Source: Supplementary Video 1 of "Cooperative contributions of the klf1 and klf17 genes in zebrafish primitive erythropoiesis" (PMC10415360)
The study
The authors use CRISPR–Cas9 to make zebrafish lacking klf1, klf17 or both. These genes encode Krüppel-like transcription factors expressed where the embryo's first (primitive) red blood cells form. They ask what the genes do, alone and together, in primitive blood development.

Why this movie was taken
It is the wild-type reference in a set of four films of blood circulation in the trunk at 48 hours postfertilization; the other three show the klf1 mutant, the klf17 mutant and the klf1-klf17 double mutant. This file shows one live wild-type embryo in a single transmitted-light view, with no fluorescent marker visible. For imaging, the paper describes anaesthetising fish with tricaine and mounting them in 3% methylcellulose. Most circulating blood cells at this stage are primitive erythroid cells, whose own colour is red. There are 39 frames of 800 by 600 pixels; the frame interval and scale are not given, and no clock or scale bar is printed.

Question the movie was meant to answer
What does blood circulation in the trunk look like in a wild-type embryo at this stage, including whether, where and how abundantly blood cells move?

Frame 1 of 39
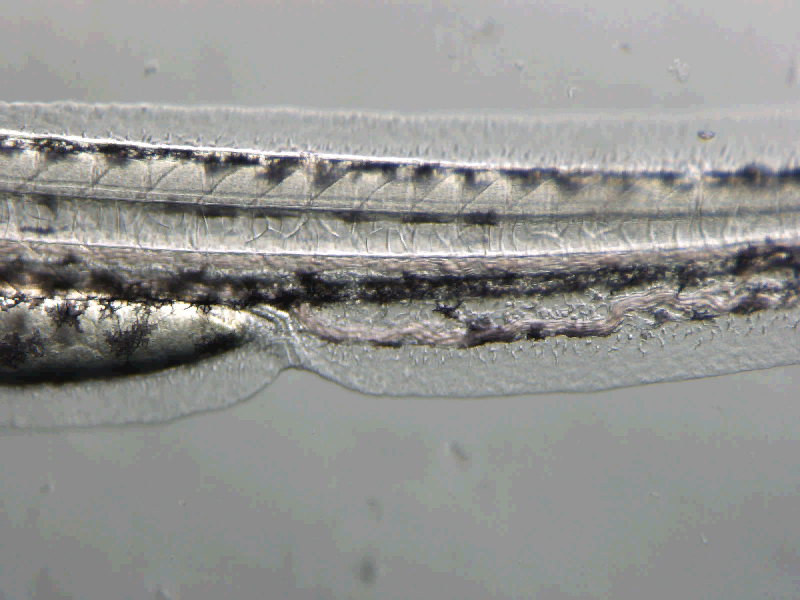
In this 48-hour wild-type embryo, primitive red cells fill the main vessels of the trunk. From other work, the heart sends them tailward through the dorsal aorta beneath the notochord, and the caudal and posterior cardinal veins return them toward the head, with side branches rising between the muscle segments. The large vacuolated cells of the notochord mark the body axis, with chevron-shaped muscle segments and the neural tube above. The yolk extension ends near the cloaca, where the trunk gives way to the tail.

The vessels already look well filled. Haemoglobin's own tint and a fine streaky texture, probably crowded erythroid cells drawn out by their own motion, occupy the band beneath the notochord. They also fill a winding ventral channel in the tail, most likely the caudal vein, which bends dorsally behind the cloaca toward the cardinal vein. The looser tissue between the two channels lies where the caudal venous plexus and future blood-forming niche develop. Melanophores hide parts of the trunk vein, so gaps there need not mean missing blood.

Klf1 and klf17 encode transcription factors expressed where primitive red cells form. This unperturbed embryo sets the normal cell abundance, haemoglobin tint and route against which the mutants are judged. One frame shows blood in place but cannot establish flow; later frames must test that.

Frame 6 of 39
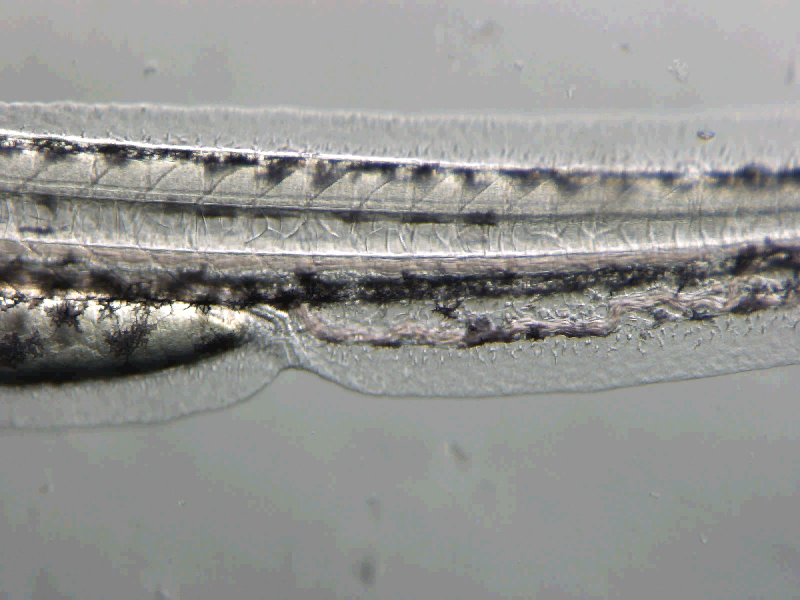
Blood is circulating tailward through the aorta and headward through the caudal vein. The cells can be followed from frame to frame in both columns, while the notochord, muscle segments and melanophores keep their places apart from a slow common drift. Direction is therefore seen here, not only assumed from anatomy. Cells also thread the narrow intersegmental vessels beside the notochord and neural tube, so this stage already has a side circuit.

Flow in the aorta is pulsatile. Its cells slow from frame 1 and appear as separate grains by frames 3 and 4, when they advance only about one cell length per frame; they are drawn out again at frame 5 and smear into smooth, lengthwise streaks by frame 6. The likely cause is a heartbeat: the next pressure wave drives cells tailward fast enough to blur within one exposure.

In the caudal vein the streaks of frame 1 shorten until about frame 5 and are starting to lengthen again at frame 6. Venous cells therefore slow and recover shortly after arterial ones. Their slowest advance is still about two cell lengths per frame, a first hint that the venous pulse is gentler. A delay across the compliant vessel loop could explain the lag, though one cycle cannot establish it.

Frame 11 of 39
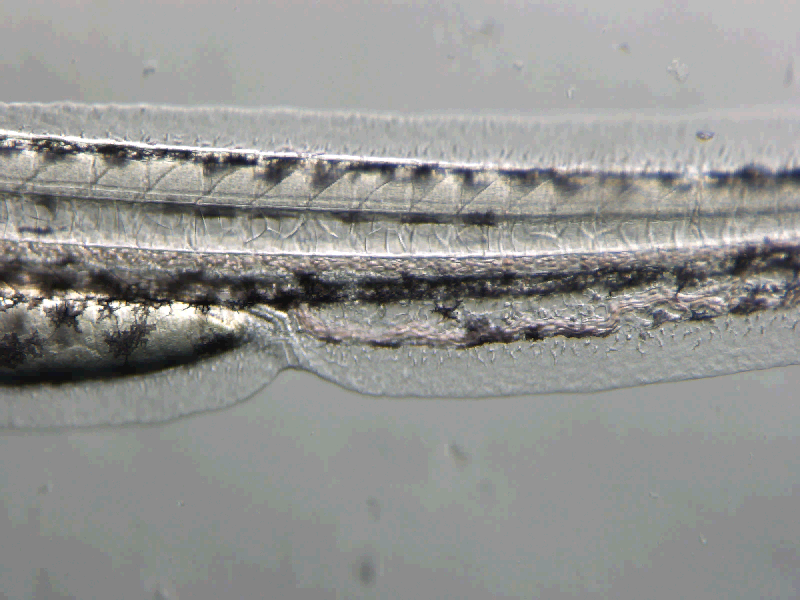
The aorta has passed from fast to slow flow, as expected when a ventricular ejection ends and pressure falls in diastole. Its red cells are still drawn into smooth streaks through frames 7 and 8, break into short dashes by frame 9, and resolve into packed grains by frames 10 and 11. The return of the grainy state seen around frames 3 and 4 strengthens the case for a heartbeat. One cycle would then span roughly seven frames, though two slow phases are a thin basis.

The caudal vein follows a little behind. Its streaks are longest around frames 7 and 8, then shorten over frames 9 to 11 as the arterial cells slow. The two vessels thus rise and fall nearly together, with the vein late by about a frame. This suggests one heartbeat felt in both, probably delayed and smoothed by compliant vessel walls and the resistance of the tail circuit.

Even at their slowest, the arterial cells fill the vessel with no obvious plasma gaps, a sign of abundant primitive erythroid cells. They do not stop: between frames 10 and 11 they still advance tailward by about one cell length.

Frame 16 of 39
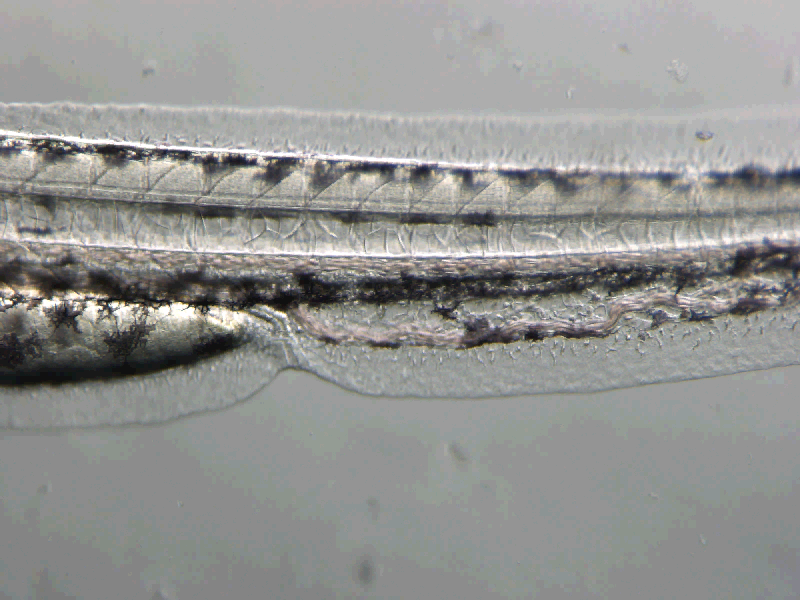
The heart has driven another pulse through the aorta, and the rhythm now looks regular. Arterial red cells remain resolvable as grains or short dashes through frame 12, smear into smooth streaks at frames 13 and 14 as ejection accelerates them, then break into dashes again by frame 16 as flow decays. Fast flow began near frame 5 and again at frames 12 to 13, which strengthens the estimate of about seven frames per beat. Without a frame interval, this gives no heart rate.

The caudal vein shares that period and trails by about one frame, a small part of the cycle: its cells look most broken near frame 12 and its streaks are long again by frames 14 and 15. Delayed transmission through the compliant tail circuit remains likely, but rhythmic atrial filling drawing blood headward could contribute; the frames cannot separate these.

Both columns stay densely packed across the beat, so primitive erythroid cells are being recirculated without visible local depletion or lasting stasis.

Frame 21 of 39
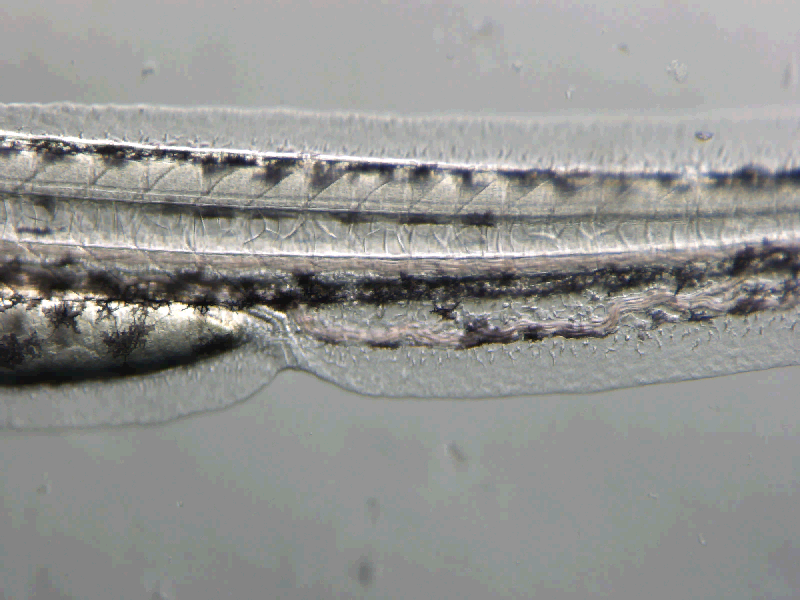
The heart has delivered a third pulse, and its shape now fits rapid ejection followed by slow run-off. Aortic red cells shorten from dashes at frame 16 to separate grains by frames 18 and 19, their advance falling steadily to about one cell length per frame. Between frames 19 and 20 they switch abruptly to smooth lengthwise streaks, which persist at frame 21. Ventricular contraction probably drives this sudden acceleration. The slower decay is expected as pressure drains through the tail vessels, perhaps smoothed by elastic recoil of the outflow tract and aorta.

Fast phases beginning near frames 5, 12 to 13 and 20 make the seven-frame rhythm convincing. The small, steadily shrinking steps between slow frames leave little room for a hidden extra beat.

The caudal vein again lags slightly: its streaks look more broken around frames 19 and 20, then lengthen by frame 21. Its modulation is milder, consistent with damping across the tail circuit. The unchanged cell packing shows that the pulse alters red-cell speed far more than local supply.

The intersegmental vessels have opposite directions of traffic. In some, cells climb away from the aorta; in others they descend, as arterial and venous vessels should. From other work, trunk intersegmental vessels settle into a roughly even mix of the two (PMC6737902).

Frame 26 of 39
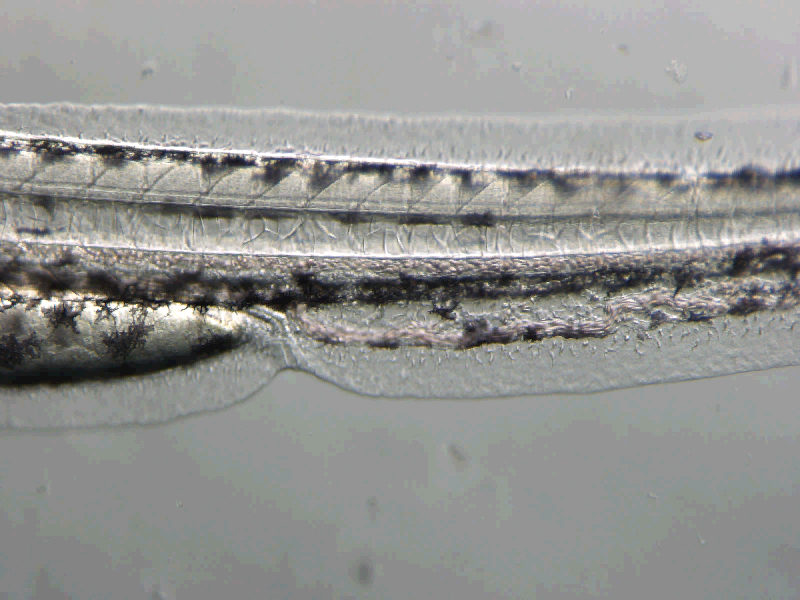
The circulation runs down from its third pulse into the slow, diastolic part of the cycle. Aortic red cells are still smeared at frames 21 and 22, break into dashes at frame 23, and resolve into packed grains over frames 24 to 26. This repeats the gradual decay of earlier beats, as expected when the ventricle stops ejecting and stored pressure drains through the tail vessels. No new acceleration has appeared by frame 26, so a seven-frame rhythm predicts one almost immediately.

Blood in the caudal vein slows later: its long streaks persist through frame 23 and shorten into a more broken texture by frame 26. Slow flow in the two vessels therefore overlaps at the end of the cycle, which fits a delayed, damped pulse better than simple alternation.

With motion blur least, the aorta's red cells can be seen packed across its width, supporting abundant primitive erythroid cells in this wild type. They creep rather than halt: from frame 25 to 26 they still move tailward by about one cell length. Cells in the caudal vein move about twice that far headward over the same step, so arterial flow falls below venous flow in speed at the end of diastole.

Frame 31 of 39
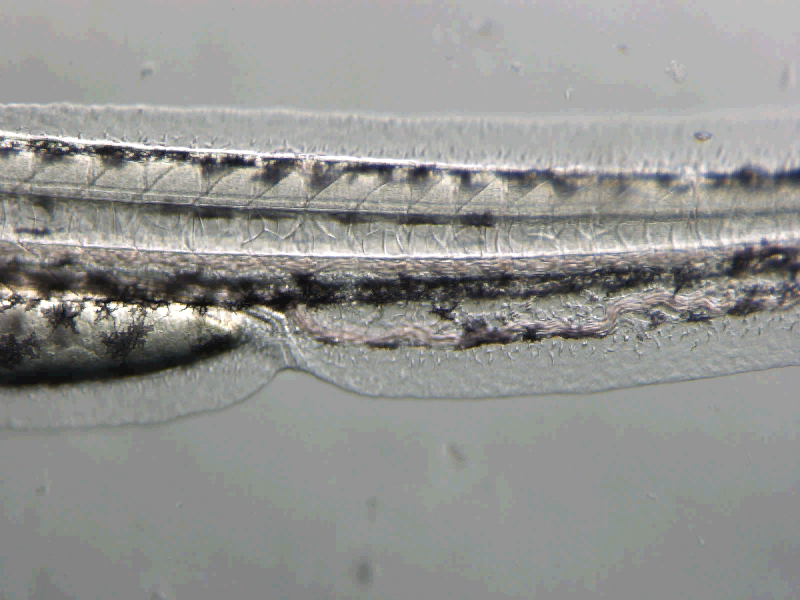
The heart has delivered its fourth pulse on schedule. Aortic red cells change from packed grains at frame 26 to smooth lengthwise streaks at frame 27, stay smeared through about frame 29, then break into dashes by frames 30 and 31. The previous note predicted this onset, and fast phases beginning near frames 5, 12 to 13, 20 and 27 point to a steady ventricular rhythm with little beat-to-beat variation. The rapid rise and slower decay again fit brisk ejection followed by run-off through the tail vessels.

The caudal vein lags as before: its cells still look broken at frame 27, are drawn into long streaks by frames 28 to 30, and begin to shorten at frame 31. Even then the streaks follow the vessel's bends in parallel, as expected of orderly, laminar flow at this small scale.

The looser tissue between aorta and vein is also perfused. Single cells travel headward along a narrow branch there, and others descend through a short channel into the main vein; these are probably remnants of the plexus or the lower ends of venous intersegmental vessels. Most traffic still uses the main ventral channel. From other work, this is expected at 48 hours, when the most ventral branch of the plexus already carries most circulating cells (PMC10706262).

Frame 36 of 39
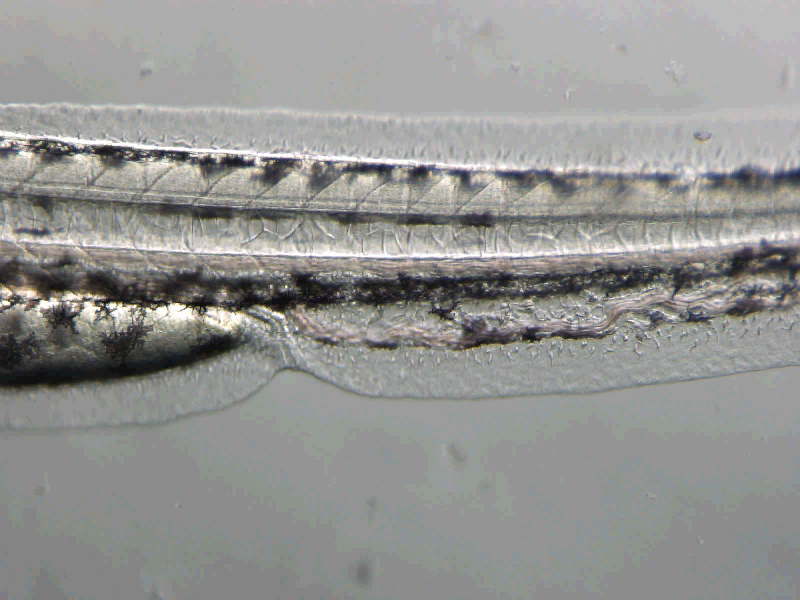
The heart has delivered a fifth pulse on time, so the trunk circulation is repeating a stable cycle. Aortic red cells slow from dashes at frame 31 to packed grains by frame 33, lengthen at frame 34, and are fully smeared into smooth lengthwise streaks at frames 35 and 36. Fast phases begin near frames 5, 12 to 13, 20, 27 and 34, supporting a regular ventricular rhythm, although the true rate still depends on the unknown frame interval.

The caudal vein again recovers slightly late: its cells look most broken around frames 33 and 34, begin to lengthen at frame 35 and form long streaks at frame 36. Its texture never smooths as completely as the aorta's, which fits a pulse damped by the tail circuit.

The aorta shows no obvious widening as its cells accelerate, so any elastic stretch is too small to resolve here and compliance remains an inference. Both columns stay full and tinted, as expected of abundant, haemoglobin-bearing primitive erythroid cells.

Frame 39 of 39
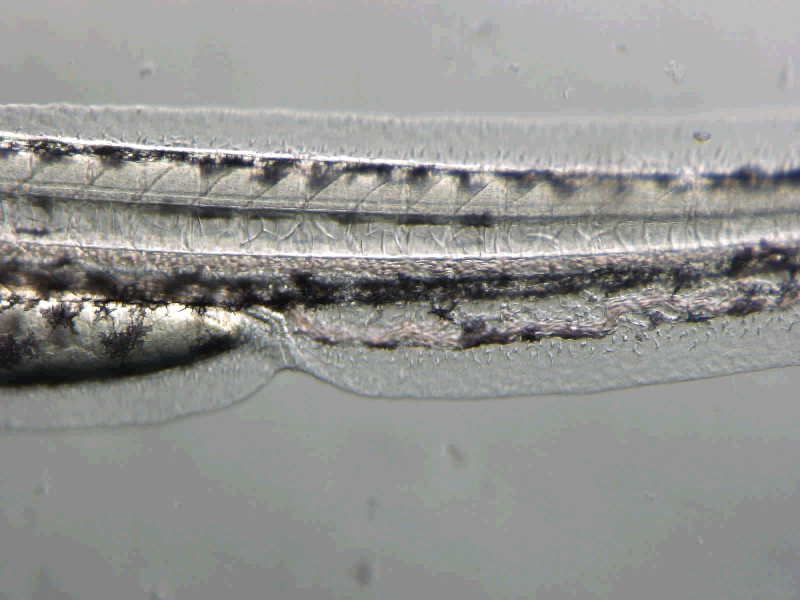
The heart's fifth pulse runs down into diastole as the film ends. Aortic red cells go from smooth streaks at frame 36 to dashes at frames 37 and 38, then to packed grains at frame 39, as expected when ejection stops and pressure drains through the tail vessels. Cells in the caudal vein form long streaks at frame 36, shorten from frame 37 and look clearly broken by frame 39, so venous return slows along with the aorta, but less deeply.

Over the whole film, this wild-type embryo keeps primitive erythroid cells moving tailward in the dorsal aorta and headward in the caudal vein, pulsing about every seven frames, with no visible pooling or stasis. Many intersegmental vessels carry cells too. The cells crowd both main channels even when aortic flow is slowest, and their tint fits haemoglobin production.

That is the reference for the mutants: fewer or paler cells would point to an erythroid defect, while weak movement of plentiful cells would point more toward heart or vessels. The two can be separated, since in gata1-knockdown embryos aortic flow and heart rate showed no clear dependence on red-cell density (PMC10721208). This film alone cannot show what klf1 or klf17 contributes.

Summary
The heart drives primitive red cells through the trunk, tailward in the dorsal aorta beneath the notochord and headward in the caudal vein. Both directions can be seen in the frames, because slow cells can be matched from one frame to the next while the notochord, muscle and melanophores shift only by a slow common drift. Cells also pass through the intersegmental vessels, climbing in some and descending in others, and through a few narrow branches between aorta and vein.

Aortic flow is pulsatile. Red cells start to blur into lengthwise streaks near frames 5, 12–13, 20, 27 and 34, then resolve into dashes and packed grains, as at frames 4, 11, 18–19, 25–26, 33 and 39. The onset is abrupt and the decay gradual, which fits ventricular ejection followed by diastolic run-off. At their slowest the cells still advance about one cell length per frame, so they creep without stopping. The caudal vein shares the rhythm of about seven frames, trails the aorta by roughly one frame and varies less, probably because the tail circuit delays and damps the pulse. Both vessels stay full throughout. The red cells' tint fits haemoglobin production by abundant primitive erythroid cells.

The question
The movie answers the question clearly in qualitative terms and only partly in numbers. In this wild-type embryo, densely packed blood cells move through the dorsal aorta and the caudal vein in regular pulses, and smaller numbers perfuse the intersegmental vessels, with no visible pooling or stasis. Frames 19–20 and 26–27 show aortic acceleration best. Frames 11, 26 and 39 show abundance best, because slow cells resolve across the vessel. Frames 28–30 show venous streaming at its fastest.

Flow direction is measurable, but peak aortic speed is not, because the fastest cells blur and cannot be matched reliably. Absolute speed and heart rate are unavailable without timing and scale. Crowding is seen through the depth of the vessel, so it gives no haematocrit or cell count. One embryo cannot show normal variation, and the mutant comparison lies outside this film.

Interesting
1. The venous pulse is milder than the aortic pulse and trails it by about one frame in seven. The lag looks shorter toward the tail than near the cloaca, which would favour a pulse passing through the tail circuit over atrial filling drawing blood from the front. I am fairly confident of the lag, but not of its gradient along the vein or its cause. High-speed imaging of heart, aorta and vein together, with labelled red cells, would time each phase.

2. Aortic cells accelerate within one or two frames but slow over several, and keep creeping tailward through late diastole, when they move more slowly than cells in the caudal vein. This could reflect pressure stored in the outflow tract and aorta, although no aortic widening can be resolved. I am confident of the asymmetry and of continued forward motion. Fast particle-image velocimetry, at several tricaine doses, would test the role of the heart.

3. Neighbouring intersegmental vessels carry cells in different directions, and a few narrow branches feed the main vein through the future blood-forming niche. These narrow vessels may be where a shortage of red cells shows first. In gata1-knockdown embryos, lower red-cell density went with narrower intersegmental vessels while aortic flow held up (PMC10721208). I am confident that cells flow here, but less sure which branches belong to the plexus and which are the ends of venous intersegmental vessels. Confocal imaging of gata1:dsRed cells in kdrl:GFP vessels would map them.

